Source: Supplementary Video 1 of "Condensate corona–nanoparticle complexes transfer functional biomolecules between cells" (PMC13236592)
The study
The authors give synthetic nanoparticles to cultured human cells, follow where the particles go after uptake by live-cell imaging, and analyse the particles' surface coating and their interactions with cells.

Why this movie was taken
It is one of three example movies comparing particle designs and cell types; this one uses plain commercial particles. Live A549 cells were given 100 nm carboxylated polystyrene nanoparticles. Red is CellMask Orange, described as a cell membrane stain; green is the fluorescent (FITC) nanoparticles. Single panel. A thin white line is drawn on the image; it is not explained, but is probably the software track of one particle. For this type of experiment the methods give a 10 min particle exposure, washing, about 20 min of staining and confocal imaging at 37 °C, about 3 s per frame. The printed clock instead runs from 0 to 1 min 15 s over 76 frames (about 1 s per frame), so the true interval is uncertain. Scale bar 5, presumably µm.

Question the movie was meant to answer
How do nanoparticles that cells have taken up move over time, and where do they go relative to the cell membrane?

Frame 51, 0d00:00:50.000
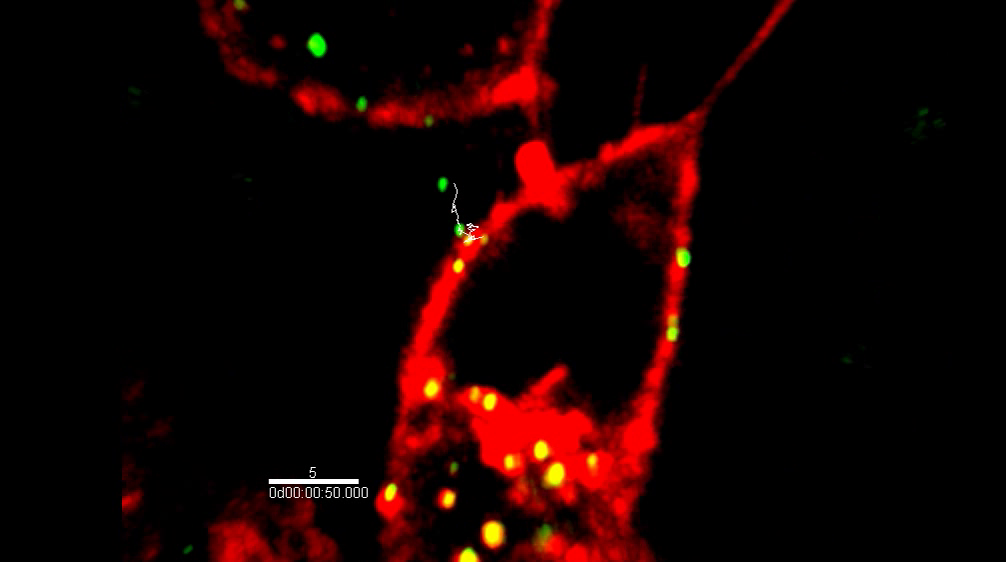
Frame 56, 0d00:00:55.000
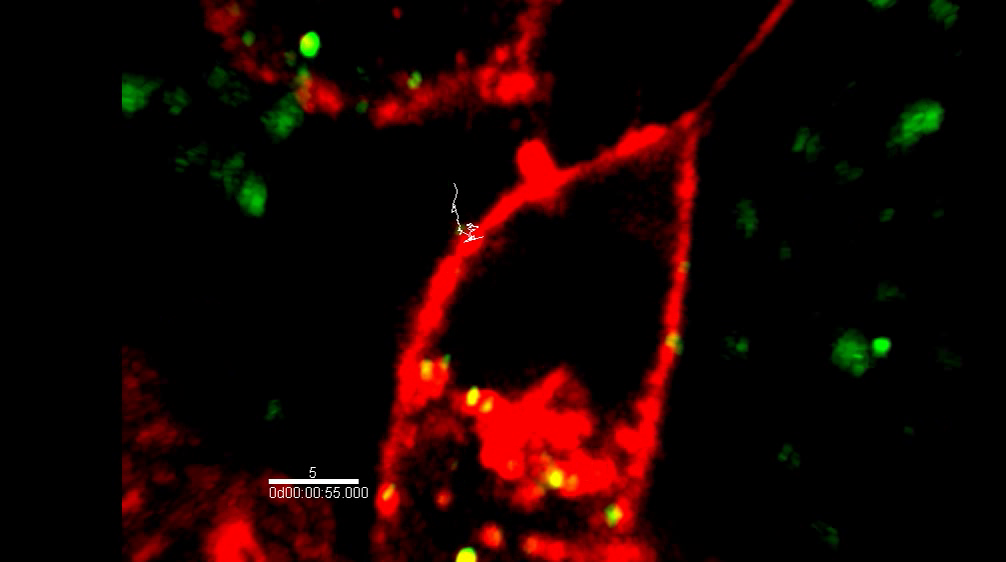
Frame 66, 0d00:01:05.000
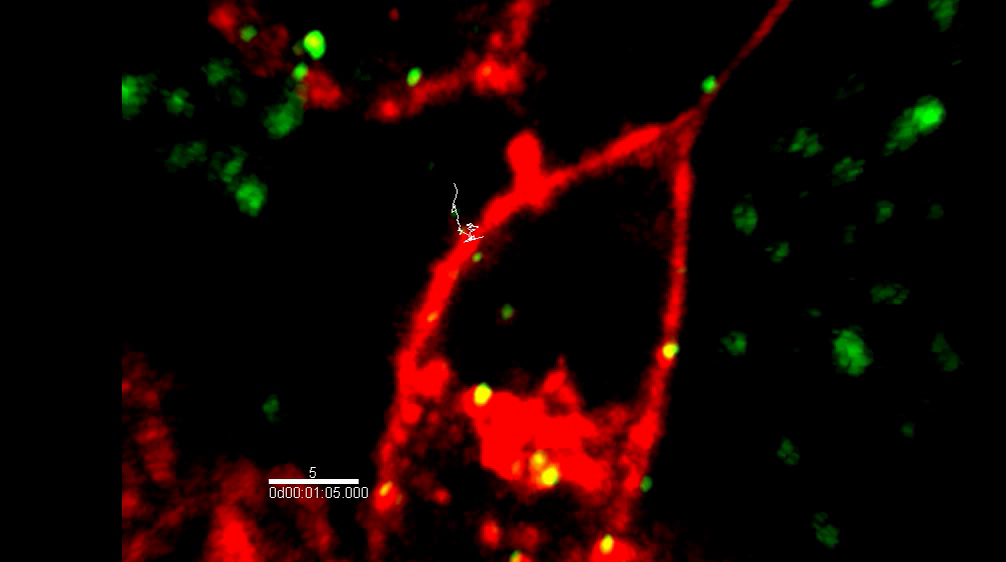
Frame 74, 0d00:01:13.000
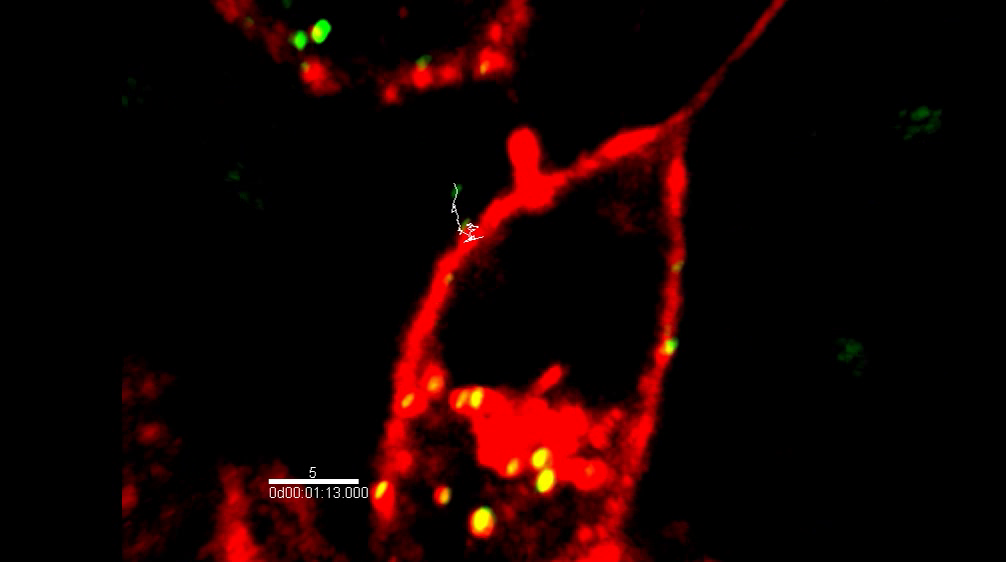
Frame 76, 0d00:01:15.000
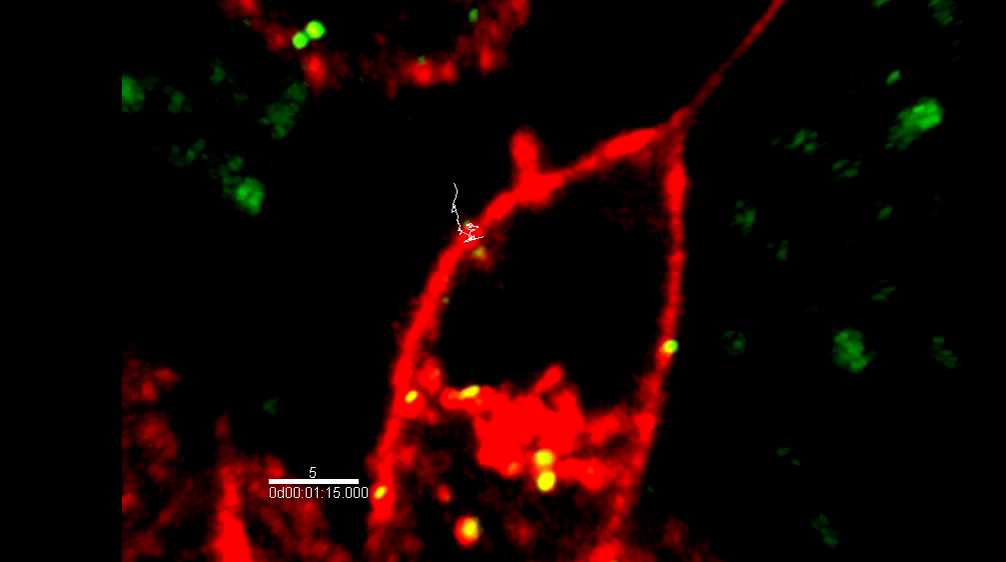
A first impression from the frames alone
The fast-moving particle probably passes beneath the nucleus, on the substrate side. Seen: the particle that parks over the oval is faint in frames 63 and 65, brighter in 66, absent in 67 and bright again in 69. Its brightness rises and falls with the patches outside, the opposite of most border particles. Inference: if those patches lie on the glass, the parked vesicle lies in the thin cytoplasm between nucleus and basal membrane. A run of up to about 2 µm/s into that narrow space, a pause and a probable return would be an unusual route. Earlier notes left open whether it was above or below the nucleus.

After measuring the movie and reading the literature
A particle's vesicle probably slips beneath the nucleus
In one lung cancer cell, one vesicle carrying nanoparticles probably ran along the cell edge, stopped for about nine frames over the dark oval that is probably the nucleus, and seems to have left; its brightness changes as the focus wobbles suggest it sat on the glass side of the nucleus, not on top.

The decisive tests, a z-stack with nuclear and glass markers, cannot be run on this movie. The case is one vesicle, one cell, nine frames.

Cells hold swallowed particles in membrane vesicles, commonly hauled along microtubules. In a flat cell the nucleus fills much of the height, so a vesicle seen over it lies above it, below it or in a fold of its envelope. The first reader argued for below, from brightness alone.

The particle is real. It probably ran up the left wall and turned into the dark oval, then parked at one place in frames 63-71. Its green signal follows the patches outside the cell (rho 0.82, p 0.005), and so does its red membrane signal (0.80). Among controls, 24 of 26 outside spots have rho of at least 0.72, while 11 of 17 isolated cell spots are negative, 8 of them below -0.5. The two patch fields fluctuate together (0.98), as focus wobble would give.

The weak step was whether bright patches mean focus nearer the glass. The cell outline helps: when patches brighten, both outer edges and both inner wall edges move outward, at four red thresholds. Simple brightening would push inner edges the other way. Adherent cells widen toward their base, so bright patches should mean lower focus; that is general knowledge, not a measurement. A focus index made from red alone, trained on frames 1-62, also correlates with the particle (0.67-0.72, p about 0.02), so the result does not hang on the patches.

Several measurements go against a firm claim. The oval's area does not grow with patch brightness in raw data, only after detrending. A cruder dark-area measure fell (-0.60). Within the nine frames, cell width is not a significant predictor, and the right edge is reversed. Frame 69 is too bright for the patches. One other cell spot has rho 0.90. A basal envelope fold would look the same (compare PMC5362417).

Speed reaches 2.5 µm per frame in the probable exit, but the interval is 1 or 3 s. Motor transport, docking and purpose are untested. No repeat appeared in 0 of 2 other movies.

The paper passages and figures examined do not mention this. The nearest paper opened tracks 100 nm particles in A549 vesicles in three dimensions (PMC9035719). What remains new is one example of a glass-side visit beneath a nucleus: probably true, mostly ordinary. The useful by-product is that focus wobble helps sort particles by height in this movie.

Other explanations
1. Vesicle in a nuclear-envelope infold open to the basal side: about 0.12. Fits the same brightness and pause; untestable without an envelope marker. Late endosomes in such infolds are published (PMC5362417).
2. Vesicle above the nucleus: about 0.09. Needs bright patches to mean higher focus; the edge shifts argue against, but this rests on general knowledge of cell shape.
3. Own z motion or flicker, agreeing with patches by chance: about 0.08. Against it: p 0.005 with patches, p about 0.02 with the red-only index, and matching red. For it: frame 69.
4. The oval is not a nucleus: about 0.05. Shape and the perinuclear membrane cluster fit a nucleus; no marker proves it.
5. Free particle between cell and glass: about 0.01. It has a red signal and probably comes from the cell wall.

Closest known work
Nearest: PMC9035719 (opened in part). 3D tracking of 100 nm fluorescent particles in A549 endocytic vesicles on glass; microtubule-driven quasi-2D motion, slower near the nucleus. Same cell line, particle size and kind of cargo. Left as new: only one run, pause and probable return on the glass side of a nucleus; the passages read do not describe this.
PMC5482975 (opened in part): 3D vesicle motion along microtubules, pausing and passing obstacles; the obstacles in the passages read are microtubule intersections and other vesicles.
PMC5362417 (opened in part): Rab7 late endosomes in nuclear-envelope infolds with extracellular-vesicle cargo; same place in projection, different compartment.
PMC3637372 (opened in part): carboxylated polystyrene in HEp-2 nuclei as a diffuse signal; here it is punctate with red.
PMC9798377 (opened in part): tracking of commercial particles and vesicles in A549; quotes microtubule motor speeds of a few µm/s.
Not opened: PMC4579783, nuclear-envelope-associated endosomes.

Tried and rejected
Gain or exposure change: rejected, since 11 of 17 cell spots and the inner wall edges change the opposite way.
Red inside the oval as a depth test: positive over the movie (rho 0.48) but the oval stays nearly black in several bright-patch frames, so not used.
Dark-area count (-0.60): included space outside the cell; the clean oval area is flat in raw data and positive only after detrending, so the "widening oval" argument was weakened.
Cell width within frames 63-71: inconclusive.
Video 2 oval spot: no clear repeat.
Exact height from the particle-to-patch ratio: ratio varies from 296 to 1091 outside frame 67, so no height is given.
First local tracking of controls swapped spots and was repeated on isolated spots.

